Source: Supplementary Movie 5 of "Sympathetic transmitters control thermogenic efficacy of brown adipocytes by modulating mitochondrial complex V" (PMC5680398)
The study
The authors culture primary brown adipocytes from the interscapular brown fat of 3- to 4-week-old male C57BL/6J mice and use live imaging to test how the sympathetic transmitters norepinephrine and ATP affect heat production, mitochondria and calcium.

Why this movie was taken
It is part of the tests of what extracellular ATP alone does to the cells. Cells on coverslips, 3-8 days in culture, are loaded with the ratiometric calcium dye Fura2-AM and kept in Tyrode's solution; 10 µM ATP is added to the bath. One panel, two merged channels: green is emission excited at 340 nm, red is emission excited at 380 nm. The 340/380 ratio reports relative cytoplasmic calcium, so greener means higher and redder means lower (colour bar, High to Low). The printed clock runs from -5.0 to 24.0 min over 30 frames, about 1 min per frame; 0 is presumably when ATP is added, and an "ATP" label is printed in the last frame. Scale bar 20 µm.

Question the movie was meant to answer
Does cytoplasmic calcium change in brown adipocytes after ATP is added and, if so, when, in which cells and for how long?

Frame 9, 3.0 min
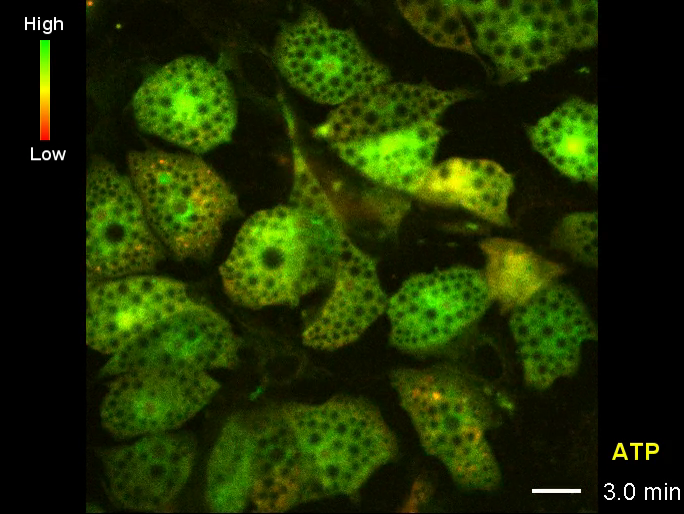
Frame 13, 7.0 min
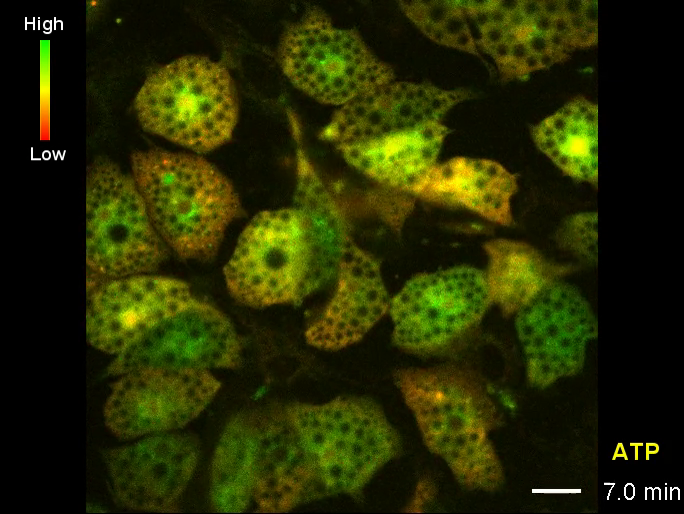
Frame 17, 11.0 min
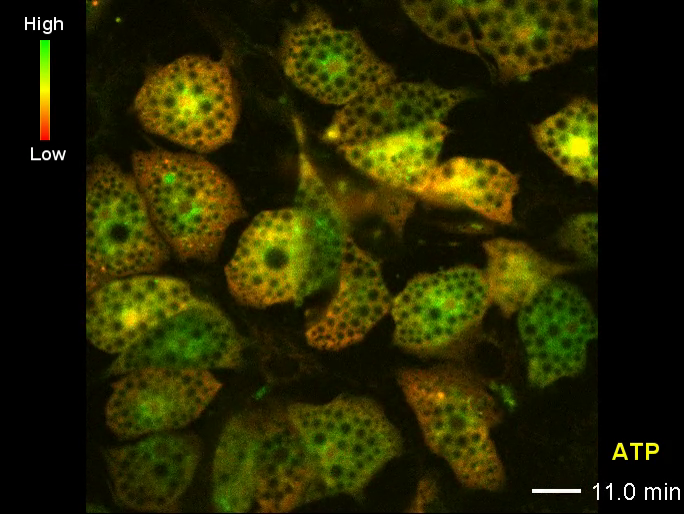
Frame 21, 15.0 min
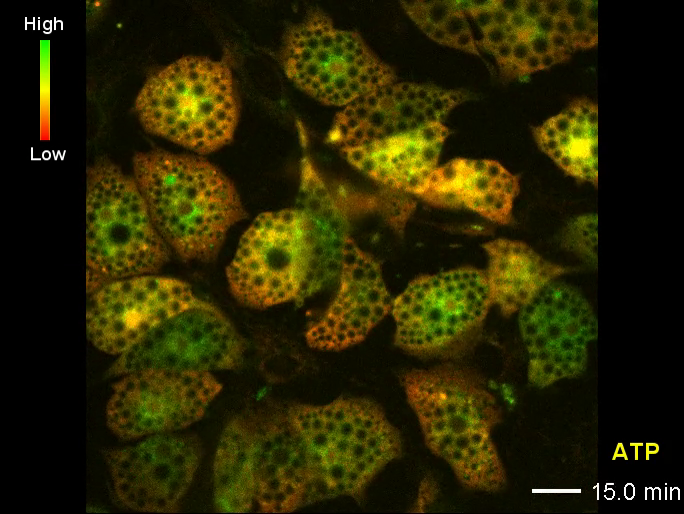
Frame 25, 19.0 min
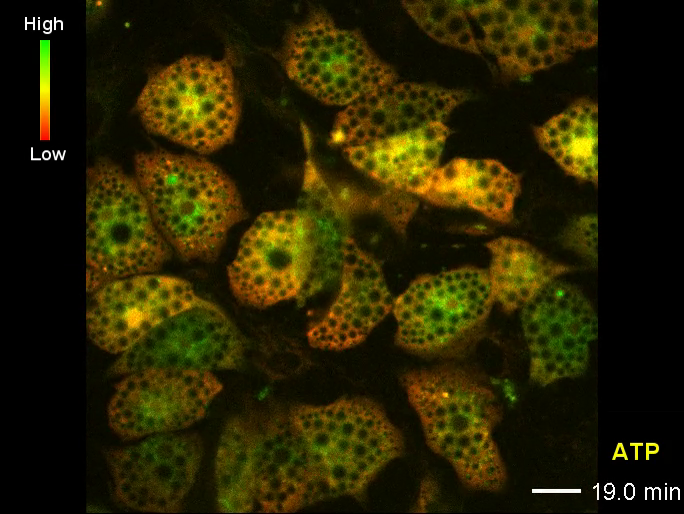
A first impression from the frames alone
Two kinds of ATP response side by side: brief transients and long plateaus, even in touching cells. Seen: all followed cells rise together by frames 7-8, but a few stay at a high ratio long after their neighbours have returned. The earlier notes measured two late cells, one back near baseline only around frame 27. By eye, a second droplet-packed cell at the left also keeps a high-ratio rim well beyond frame 13 while the cell touching it recovers. Established: store release followed by desensitization gives brief signals, while store-operated or P2X entry can sustain them. Inference: the cells may fall into classes of purinergic receptor or entry route, with weak coupling between neighbours. A common onset with separate endings points to differences in shut-off more than in sensing.

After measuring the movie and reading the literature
A few brown-fat cells keep calcium raised longer
After ATP is added, all 25 measured brown-fat cells peak in calcium at two minutes and 22 are back near baseline by 14 minutes, but two cells, one of them touching a recovered cell, are then still at nearly half of their peak, and a third shows a weaker, less certain delay.

The deciding tests for cause, removing bath calcium or blocking Orai or P2X during the plateau, cannot be made on this movie, and there is no second calcium movie. What follows is one field of 25 outlined cells.

All 25 brown adipocytes peak in the calcium ratio two minutes after ATP. Twenty-two are back near baseline by 14 min, spanning -0.21 to 0.08 of peak. Two are not. The droplet-packed cell at the right is still at 0.42 and the small cell at the right edge at 0.47; they fall to a quarter of peak only at 18.5 and 20.9 min. The right cell touches a droplet-poor cell already at 0.04; the small cell stands apart. A third cell, at lower left, is at 0.23. Redrawing every outline 40 times never closes the gap for the two clear cells: the lowest 5% limit is 0.37, the highest 95% limit of an ordinary cell 0.07.

For the right cell this is very probably calcium. Its late fall pairs rising 380 light with falling 340 light, its dye trend is ordinary, and it withstands changes in background and static green. Some results go against a simple reading. Boxes within that cell range from 0.11 to 0.69 at frame 14. The small cell's total-dye proxy does not decline as in other cells. The lower-left shelf shrinks to 0.10 once static green is removed, and its 380 light never recovers. The plateaus end over several minutes, not suddenly.

The reader's interpretation is partly supported. A common peak with separate endings points to shut-off or continued entry, but which is inference. 'Classes' is not shown: one cell is intermediate, and two groups are preferred at frame 20 but one at frame 12. Coupling is unmeasured; nearest-neighbour similarity is inconclusive.

The paper calls the response transient and plots mean calcium only, for 63 cells in Fig. 4c and 13-25 in Fig. S7; single-cell plots in Fig. 3 are of heat and membrane potential.

The kind of result is known. A brown adipocyte line given the same ATP dose shows diverse single-cell calcium responses, put down to mixed receptors, and white 3T3-L1 cells show a shared spike with sustained or transient endings. What is left is a small new case: a timed, minority plateau in primary brown adipocytes, in two clear cells. It needs more fields before a mechanism is worth chasing.

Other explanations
1. Dim dye or 340-excited autofluorescence. For: static green cores; regional disagreement in the right cell; left cell's 380 never recovers and its shelf shrinks to 0.10 after green removal. Against: right and small cells survive every background, green and outline test. About 7% for right, 10% small, 35% left.
2. Slower clearance or mitochondrial release instead of continued entry. For: not separable here. Against: in the small cell a near-flat shelf (slope -0.012 then 0.002 per min) precedes a faster fall (-0.041), and in the right cell the fall also speeds up (-0.022 to -0.055 per min), unlike simple slow decay. About 30%.
3. One continuous spread of decay times. For: cell with half-time 7.3 min, several shoulders, one-component fit at frame 12. Against: gap at frames 16-20 between two cells above 0.4 and the rest. About 65%; it challenges 'classes', not the late cells.
4. Late or uneven ATP arrival. Against: the right late cell is one of the fastest (0.98 at frame 7). About 5%. Local ATP breakdown or release by cells is untested.
5. Damaged cell. For: a green speck appears in the right late cell from about frame 20. Against: its ratio returns to baseline. About 10%.
6. Focus, overlap or edge movement. For: sharpness varies, left cell is overlapped, small cell is at the edge with an odd dye trend. About 5% right, 15% small, 25% left.

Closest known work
NEAREST: PMC13548067 (passages opened; figure not seen). Fura-2 in WT-1 brown adipocytes, 10 µM ATP, traces of 10 cells; fast and slow signals, and 'diverse Ca2+ responses' attributed to mixed P2X/P2Y expression. Same: cell kind, dose, dye and idea. Left as new: primary cells, a half-height plateau in 2 of 25 cells with a timed late decline, one beside a touching recovered cell.
PMC5813502 (passages opened): 3T3-L1 white adipocytes, 100 µM ATP. Spike in all; 73% sustained, 20% oscillating on a plateau, 7% returning to the starting level; plateau by STIM1/ORAI1. Same: spike in all with separate endings. Differs: white line, tenfold ATP, plateau is the majority.
PMC8954896 (passages opened): human adipocytes, peak plus bath-calcium-dependent plateau; averaged traces.
PMC13204437 (passages opened): gap-junction-coupled perivascular adipocytes, NE; bears on coupling only.
PMC5715378 (review, passages opened): cites Lee and Pappone on multiple P2 receptors and calcium in brown adipocytes, which I did not read and which may overlap.
PMC13538712 (keywords searched, no match; abstract opening): Orai1 in brown fat.

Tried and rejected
Outline choice: rejected by 40 random redrawings per cell. Background and static green: rejected for the two right-hand cells, not for the left. Faster dye loss: rejected for the right cell; the small cell's dye trend is odd in the other direction. Late ATP arrival: rejected for the right cell. My first draft said the plateau ends abruptly and uninfluenced by neighbours: withdrawn, since the largest 3-frame fall is only 0.17-0.18 and influence was never tested. Two populations: frame-dependent. Late level against dye, baseline or position: not significant; against peak amplitude rho 0.54, p 0.006, unadjusted for six tests. Nearest-neighbour similarity: p 0.09, inconclusive. No calcium dye in Movies 3 and 4.

